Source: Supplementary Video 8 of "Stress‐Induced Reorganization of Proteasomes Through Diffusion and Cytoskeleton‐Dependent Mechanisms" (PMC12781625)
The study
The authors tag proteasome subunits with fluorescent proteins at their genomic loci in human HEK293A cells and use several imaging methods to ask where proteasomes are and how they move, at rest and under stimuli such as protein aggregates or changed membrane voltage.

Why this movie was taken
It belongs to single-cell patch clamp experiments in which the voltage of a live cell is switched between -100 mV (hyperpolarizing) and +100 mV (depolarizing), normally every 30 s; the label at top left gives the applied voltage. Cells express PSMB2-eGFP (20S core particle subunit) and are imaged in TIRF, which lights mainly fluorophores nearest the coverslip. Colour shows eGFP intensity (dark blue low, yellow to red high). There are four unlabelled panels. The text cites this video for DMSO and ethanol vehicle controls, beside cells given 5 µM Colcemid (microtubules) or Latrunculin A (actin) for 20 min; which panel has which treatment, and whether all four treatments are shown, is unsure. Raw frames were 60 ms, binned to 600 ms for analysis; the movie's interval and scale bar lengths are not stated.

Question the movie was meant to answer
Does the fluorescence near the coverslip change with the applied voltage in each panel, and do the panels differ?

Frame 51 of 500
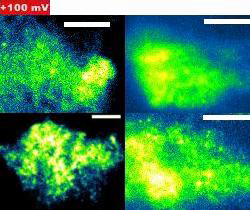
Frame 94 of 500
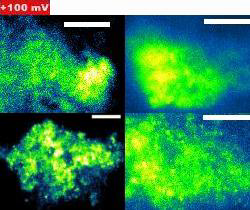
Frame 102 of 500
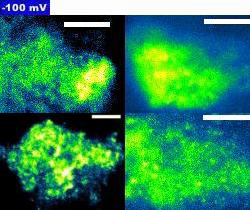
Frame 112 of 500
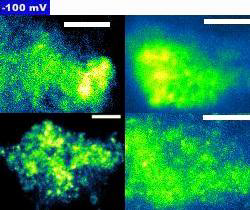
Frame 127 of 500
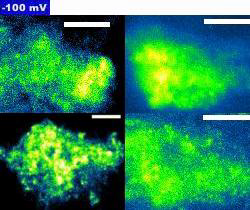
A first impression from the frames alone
Edge and centre of one basal footprint respond to voltage in opposite directions. Seen: in all five +100 mV steps the upper margin and upper end of the bright band gain PSMB2 signal, and they lose it after each of the four returns to -100 mV. The lower patch and side arm tend to thin at +100 mV and refill at -100 mV, clearly in early cycles and weakly later. Uniform lamp or bleaching effects cannot make regions of one cell move in opposite directions. Inference: voltage may tilt or flatten the basal membrane, shift cytosol from centre to edge through volume or cortical tension, or recruit proteasomes locally. A whole-cell average would largely cancel such a response, so cells scored as non-responders could hide one.

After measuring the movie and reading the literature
Two differently timed voltage responses in one cell
In one of four voltage-clamped cells in this movie, proteasome fluorescence near the glass jumps up within seconds at +100 mV along the upper edge and around a dark central hole, and falls at -100 mV, while a lower patch and side arm mostly drain and refill slowly, so the cell shows two timings rather than mirror-image responses.

First, what could not be tested: this cell has no membrane dye, no inert protein, no amplifier trace and no visible pipette. The cause of what follows is therefore open.

In the lower-right cell, one of four in the movie, PSMB2 signal at the upper margin jumps within about 3-4 s of each change to +100 mV and drops as fast on return to -100 mV, at nine of nine switches. Of 155 blocks tiling the cell, 55 step this way every time and none in reverse; shifted time points give at most 16, other panels 0-1. The dark central hole and the area beside it join in, so the pattern is not simply edge against centre.

The lower patch and side arm mainly drain slowly during +100 mV and refill slowly during -100 mV, clearly for three cycles. Their averages oppose the margin in only two (patch) or three (arm) of five +100 mV steps. The first reader's 'opposite directions' is better called a fast step over a slow ramp. Two modes, with 62% and 18% of the cycle-averaged variance, support this.

The ramp is the known effect. It appears in the lower-left panel and in Videos 5 and 6, not in the USP21 control, with the sign that the paper reports. The step has the other sign and is strong in this cell only. A few USP21 blocks, 12 of 189, step weakly the same way, which if real would speak against a proteasome-specific effect.

Is the step edge motion? Mostly not. A fixed-level contour moves 6-10 pixels, but an edge measure that allows for brightness mostly moves 1-6, in the expected sense in 25 of 27 tests. A plain offset explains 70-89% of the upper-left change at eight switches, local translation 16-34%, and light also rises outside the edge. I infer that the basal surface comes nearer the glass or the cell thickens there, bringing cytosol into the evanescent field. Ion and water flow, tension, or the pipette could cause it. A focus or angle change is a live rival, though the lower region does not follow at the first switch. Video 5 shows a voltage-locked signal beside the marked pipette, of reversed sign, so mechanical coupling is also open.

The paper plots one trace per cell, noticed no morphological change, and cites this movie as a similar control. The nearest opened work reports nanometre voltage-driven deformation of HEK cells, with depolarization expected to round them. What is left is one cell's seconds-scale step, useful mainly as a caution that a TIRF trace can mix shape with transport.

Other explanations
1. Pipette or stage force locked to the amplifier (about 20%, overlapping with the shape reading as its cause). For: in Video 5 a spot near the marked pipette steps at all 4 switches, -17, +24, -34, +30, of reversed sign. Against: whole-panel translation explains at most 10%, local translation in the upper left 16-34%. Local pulling is not excluded; right-edge maps fit local translation up to 55%.
2. Focus or TIRF-angle change (about 15%). For: an offset explains much of the step map, and light rises outside the edge. Against: the lower region does not follow at the first step (offset 3%), and the patch falls while the margin rises in that cycle. Blur alone 0-16%.
3. Local proteasome recruitment (about 12%). For: USP21 cell mean does not step. Against: 12 of 189 USP21 blocks do, weakly; opposite sign to the paper's response.
4. Exchange or electrophoresis with the pipette (about 5%): untestable, pipette not visible.
5. Display or bleach-correction artefact (under 3%): one global gain cannot give different timing by region; raw channels agree.
6. One slow response with varying lag (about 10%). Against: margin steps in 3-4 s and a second mode is needed.

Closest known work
Nearest opened, besides the source: PMC6290013 (Ling et al. 2018, passages). Same: membrane voltage deforms HEK-293 cells, with centre and border of opposite sign; it warns that fluid exchange with a patch pipette can affect movement. Different: up to 3 nm in milliseconds by phase imaging; depolarization expected to round the cell. It also cites slow osmotic swelling (time constant about 30 s) with centre down and border up, slower than the 3-4 s step here. What is left as new: a seconds-scale, voltage-locked TIRF step of the opposite sign to the source's slow response, in 1 cell.
PMC12781625 (source, opened by passages): same cells and protocol; slow whole-cell response only.
PMC4595625 (search result only, not opened): TIRF height measurement, a useful control.
Other searches found nothing closer; closed-access work was not reachable.

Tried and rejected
Strict edge-centre opposition: 0 of 155 blocks step in reverse at all nine switches. Large edge advance: the 6-10 px contour shift shrinks to mostly 1-6 px with a half-maximum edge, wrong sense in 2 of 27, and an offset beats translation. Cancellation in the cell average: rejected, the panel mean oscillates at the drive period (6.8 units) and steps alternate in 9 of 9 switches; it peaks later (frame 71 of 100, lower-left 54). Repeat in other cells: Video 6 has 2 of 459 step blocks, fewer than at shifted times (up to 106), as a ramp would give; Video 5 patched cell has 7 up and 12 down of 82, no more than at shifted times. Footprint area alternates 9 of 9 here (+10, -6, +6, -9, +8, -3, +5, -3, +4%); in USP21 it alternates over the first six switches only, but a fixed threshold also follows brightness. First drift script failed; a gradient fit that recovered a known 1 px shift replaced it.

